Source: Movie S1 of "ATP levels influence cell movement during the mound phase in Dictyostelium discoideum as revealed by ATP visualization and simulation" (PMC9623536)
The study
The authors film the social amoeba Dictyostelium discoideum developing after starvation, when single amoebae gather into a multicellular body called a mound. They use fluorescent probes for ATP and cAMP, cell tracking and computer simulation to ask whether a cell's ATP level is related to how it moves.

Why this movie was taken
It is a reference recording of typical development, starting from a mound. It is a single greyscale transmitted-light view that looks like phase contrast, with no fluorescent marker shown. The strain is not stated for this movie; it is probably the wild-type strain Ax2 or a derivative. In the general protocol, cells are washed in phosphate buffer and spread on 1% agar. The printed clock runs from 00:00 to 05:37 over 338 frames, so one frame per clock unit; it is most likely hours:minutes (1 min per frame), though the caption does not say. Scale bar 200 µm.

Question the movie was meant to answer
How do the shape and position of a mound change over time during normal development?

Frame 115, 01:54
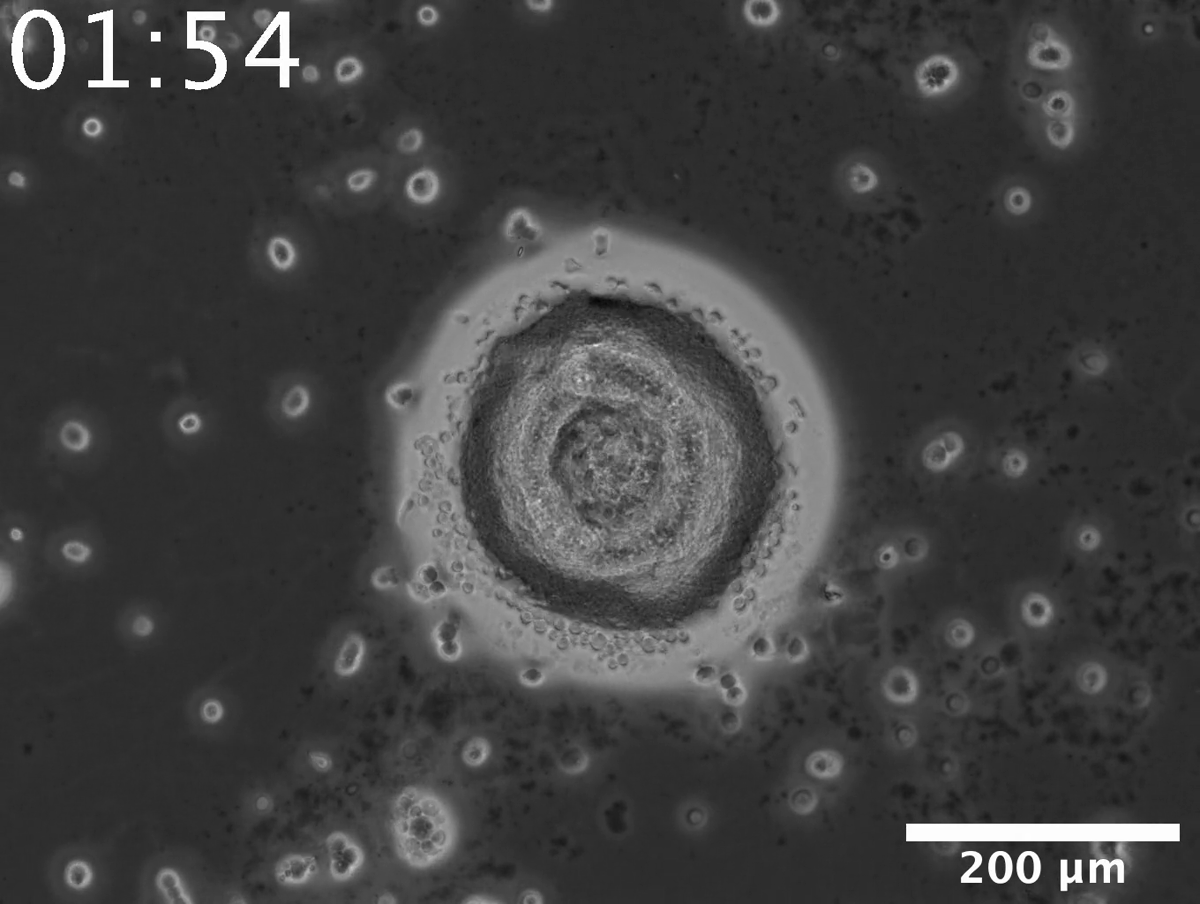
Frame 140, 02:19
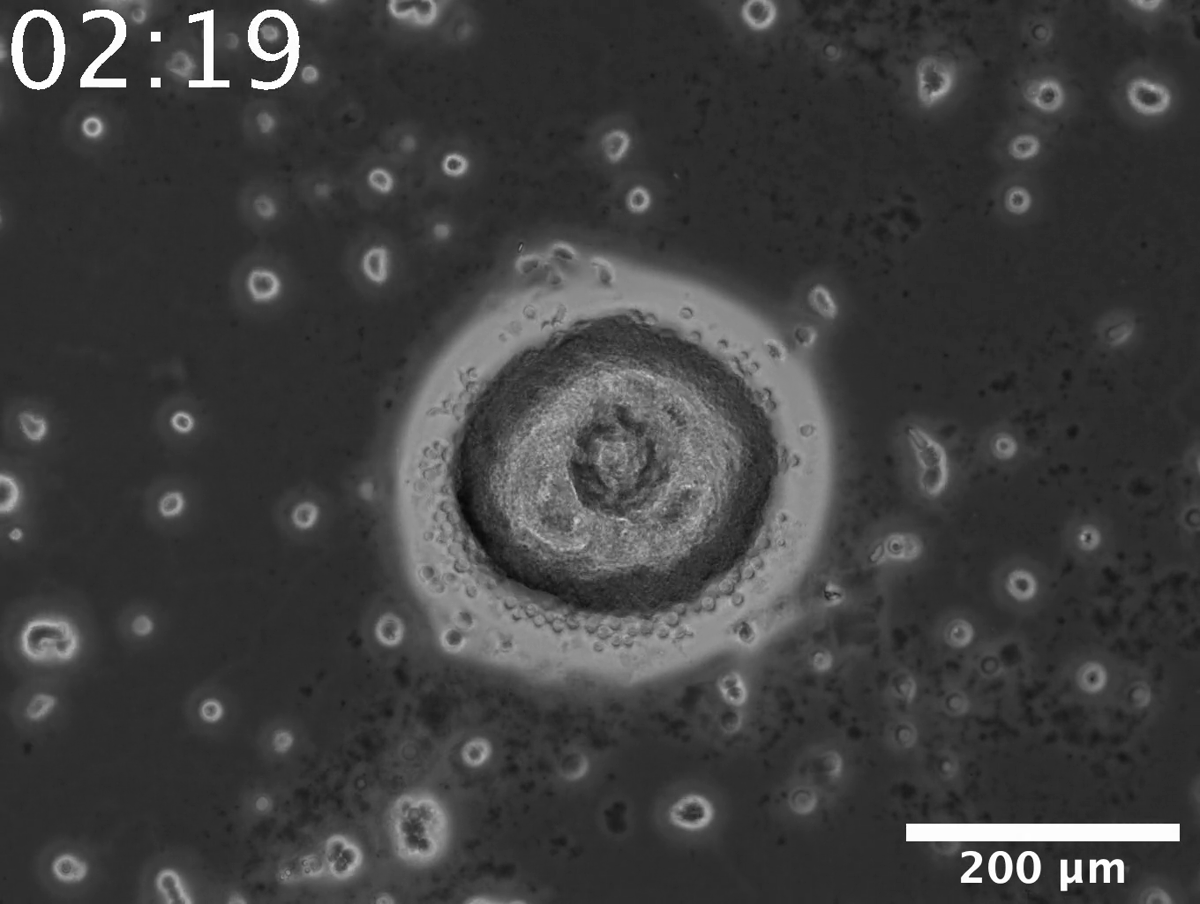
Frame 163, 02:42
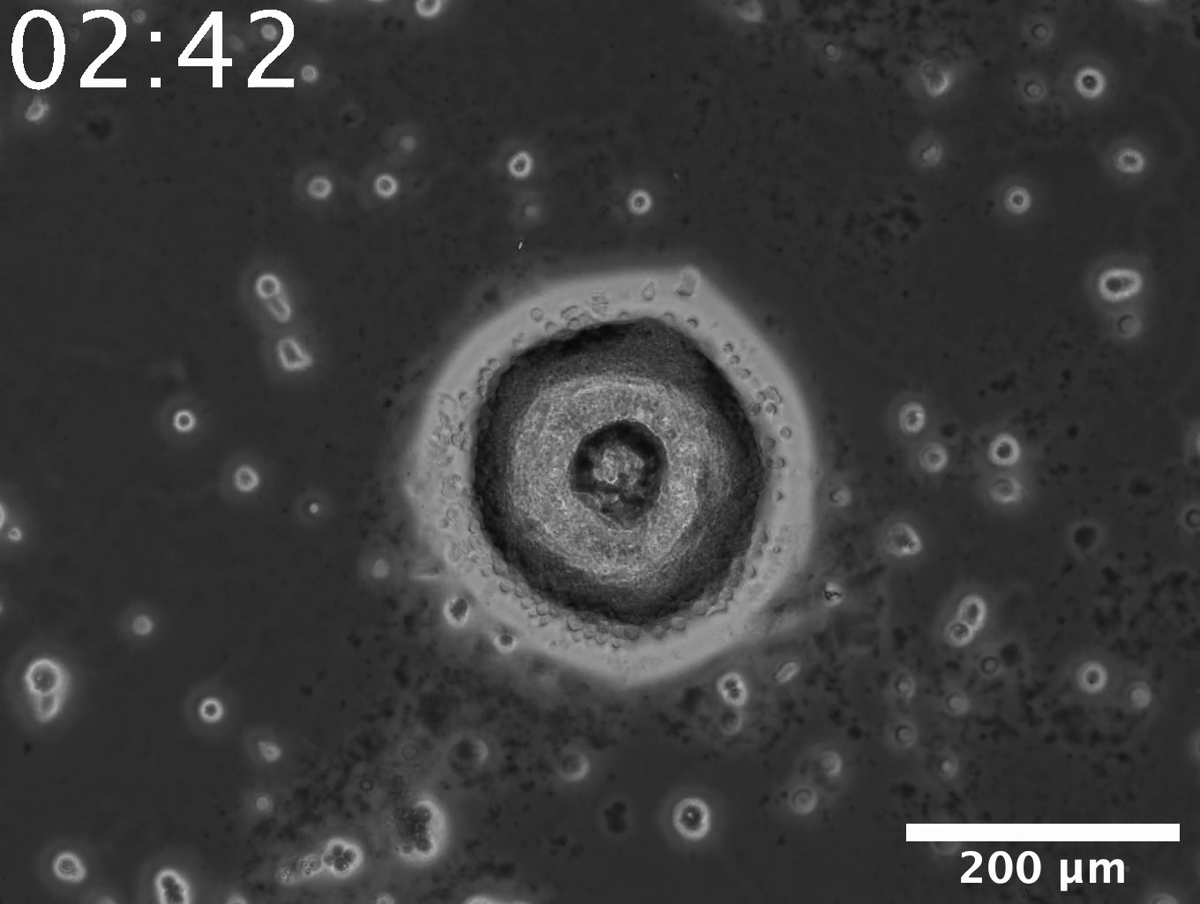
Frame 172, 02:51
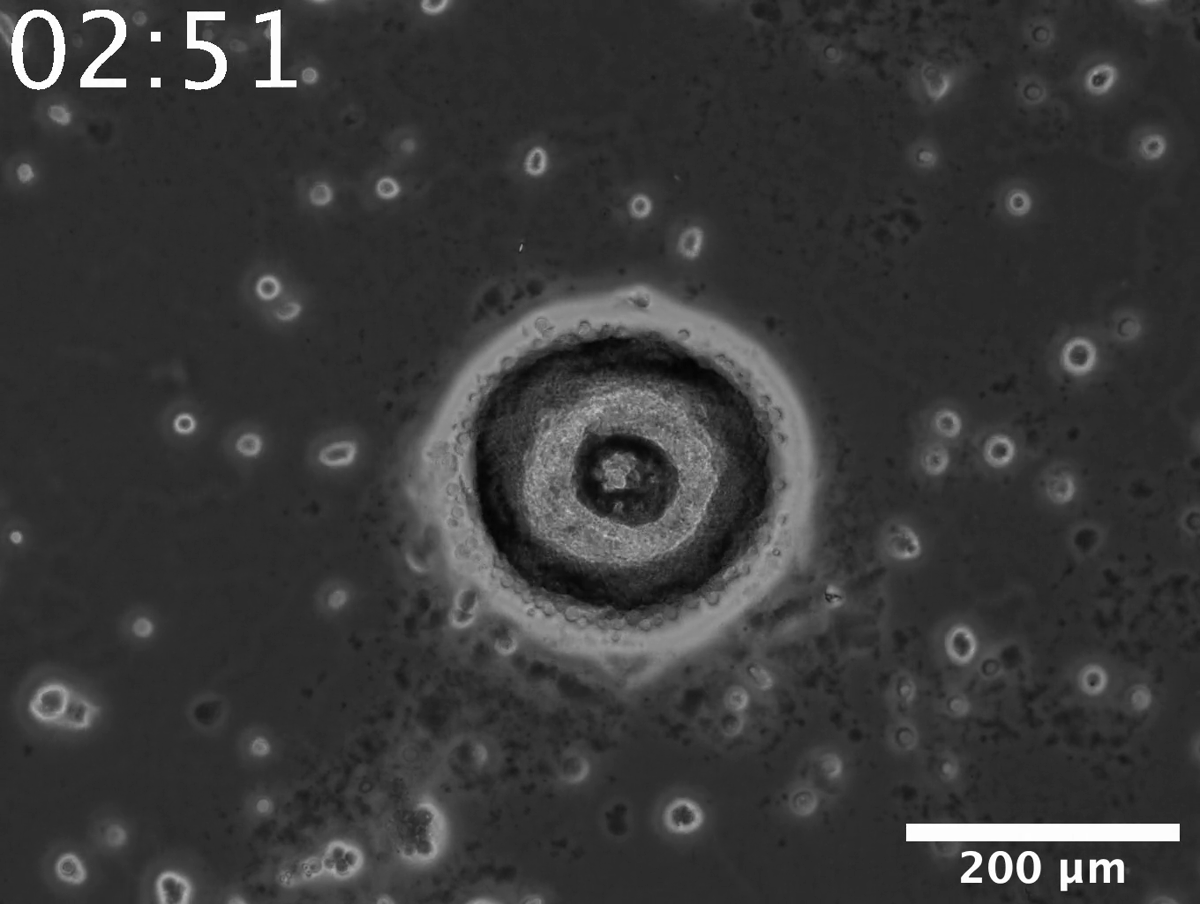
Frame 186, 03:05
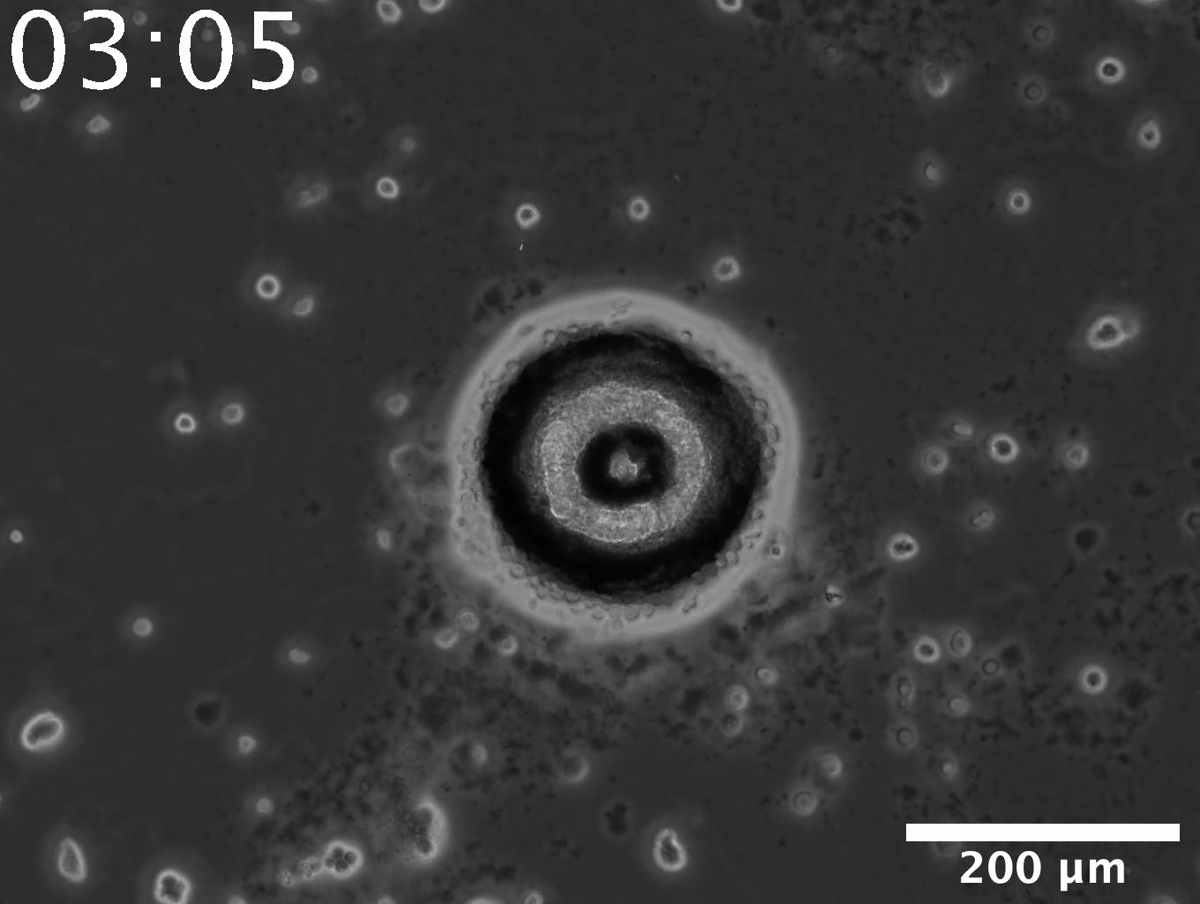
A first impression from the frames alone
Central domain turns more slowly than the ring around it across a sharp border. Seen: from 01:54 a sharply edged central disc turns the same way as the ring but at only about 3-5° per minute, against about 6-9° in the ring (rates from the notes). Inference: if all cells crawled at similar speed around one centre, angular speed should rise toward the centre. Here it falls, so central cells either travel several times slower in µm/min or move mostly vertically. A sharp slip boundary two clock hours before a projecting tip suggests two populations with different motility, adhesion or direction. Established: prestalk cells sort to the tip, but identity cannot be read here. In a study of ATP and movement, this is a natural place to measure ATP.

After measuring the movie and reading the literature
Slow-turning mound centre, already plotted by the authors
In this one rotating slime-mould mound the middle turned more slowly than the ring for about 90 minutes and then caught up; the authors' own figures already show slow central cells and, in what looks like this same mound, ATP-bright cells gathered there.

Two things speak against the finding as written. The centre does not lag throughout: at frames 170-189 it was slower than the ring in only 8 of 20 frame pairs and 2 of 4 five-frame blocks. And a sharp slip border is not shown: with 10 frame pairs per window, a step cannot be told from a ramp. Cell identity and vertical motion cannot be tested in this unlabelled single-plane movie.

Starved Dictyostelium cells gather into a mound that rotates while future stalk cells sort to its top centre. I unwrapped the frames around the mound centre and cross-correlated fine texture from minute to minute. At frames 80-169 the centre (r 16-28 µm) turned more slowly than the ring (42-54 µm) in 66 of 90 frame pairs and 16 of 17 blocks, in one mound; 19 pairs and 1 block went the other way. Pooled over frames 109-125, the rates were 2.5 and 8.5°/min at about 18 and 54 µm. Shifting the centre or shuffling frames does not produce this, and constant crawling speed is excluded. Beyond 50-60 µm the correlation is at noise level, so the outer ring is poorly measured.

The slow centre and the dark disc do not go together in time. The gradient is present at frames 80-108, before the disc is sharp (5 of 5 blocks), and gone at 170-189, while the disc is still there. The disc edge may be the optics of a rising dome; this is inference.

The paper already covers the biology. Fig. 4B plots experimental speed against distance, about 1-4 µm/min inside 25 µm and 15-18 near the rim, although as angular speed its central dip is milder than mine. Fig. 3B shows that tangential speed falls with ATP, but for peripheral cells. The first reader suggested measuring ATP here; the authors apparently did so in this mound. By eye, 6 of 6 phase panels of Fig. S3B and 4 of 4 of Fig. 2A match this movie with the same time spacing, and the ATP signal is concentrated centrally. The simulation is mixed: a slower resolvable core in S3, but fast angular motion of the innermost simulated points in Fig. 4B.

The best explanation is a slow core of sorted, ATP-rich cells combined with ordinary shear. The slower centre at frames 80-169 is seen; its cause is untested. No other real movie tests repetition. What is left as new is a time course in one mound: the core lags, then turns with the ring before the tip projects.

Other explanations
1) Shear within one rotating tissue, no population difference. Low linear speed near an axis is geometric; the gradient precedes the sharp disc (5 of 5 blocks at 80-108). About 0.45 as main cause, can coexist with the best explanation. Rigid rotation alone fails at 80-169 but fits 170-189.
2) The disc edge is the refraction edge of a rising dome, with upward motion hidden by projection. For: the disc darkens and shrinks as the mound narrows. About 0.6 for the edge (inference); untested; does not explain the early gradient.
3) True slip boundary. The border-aligned difference is positive at 150-169 but the lower bounds are 0 and 0.25°/min, the profile is irregular, and it is not resolved at 170-179. About 0.1.
4) Measurement artefact. Centre shift, shuffling and synthetic profiles argue against it inside ~50 µm. About 0.05.
5) Constant crawling speed around one centre: excluded inside ~50 µm, as it would give up to ~29°/min centrally.

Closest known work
PMC9623536 (source, opened) is nearest: slow centre, fast rim, ATP-rich centre, apparently the same mound. Left as new: only the angular-speed time course, i.e. slower centre at frames 80-169 and no difference at 170-189.
PMC7318147 (opened, passages): ATP-rich cells rotate along the mound edge until tip formation, then move to the anterior prestalk region. The passages give no radial rotation profile.
PMC6478855 (opened, passages): cAMP waves in mounds and slugs; prestalk cells sort to the top. The passages give no disc/ring rates.
PMC6345914 (abstract only, not opened): cAMP signalling shifts from waves to steady state. Different measurement.

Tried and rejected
Cartesian block-matching gave no output. Two-frame lag was unreliable beyond ~50 µm. Numerical figure-to-frame matching was impossible because figure files are not in the sandbox, so the match is by eye. The simulation core inside ~50 px was unreadable; the simulated points of Fig. 4B at r~8 µm (about 3.3 µm/min) imply about 24°/min there, so the model's innermost cells do not show the slow angular speed. My earlier statement of a compact twofold rise at the border in frames 150-170 is withdrawn as a finding: with resampling it cannot be told from a ramp. Searches found no paper on angular shear in the mound; older closed literature was not searchable.

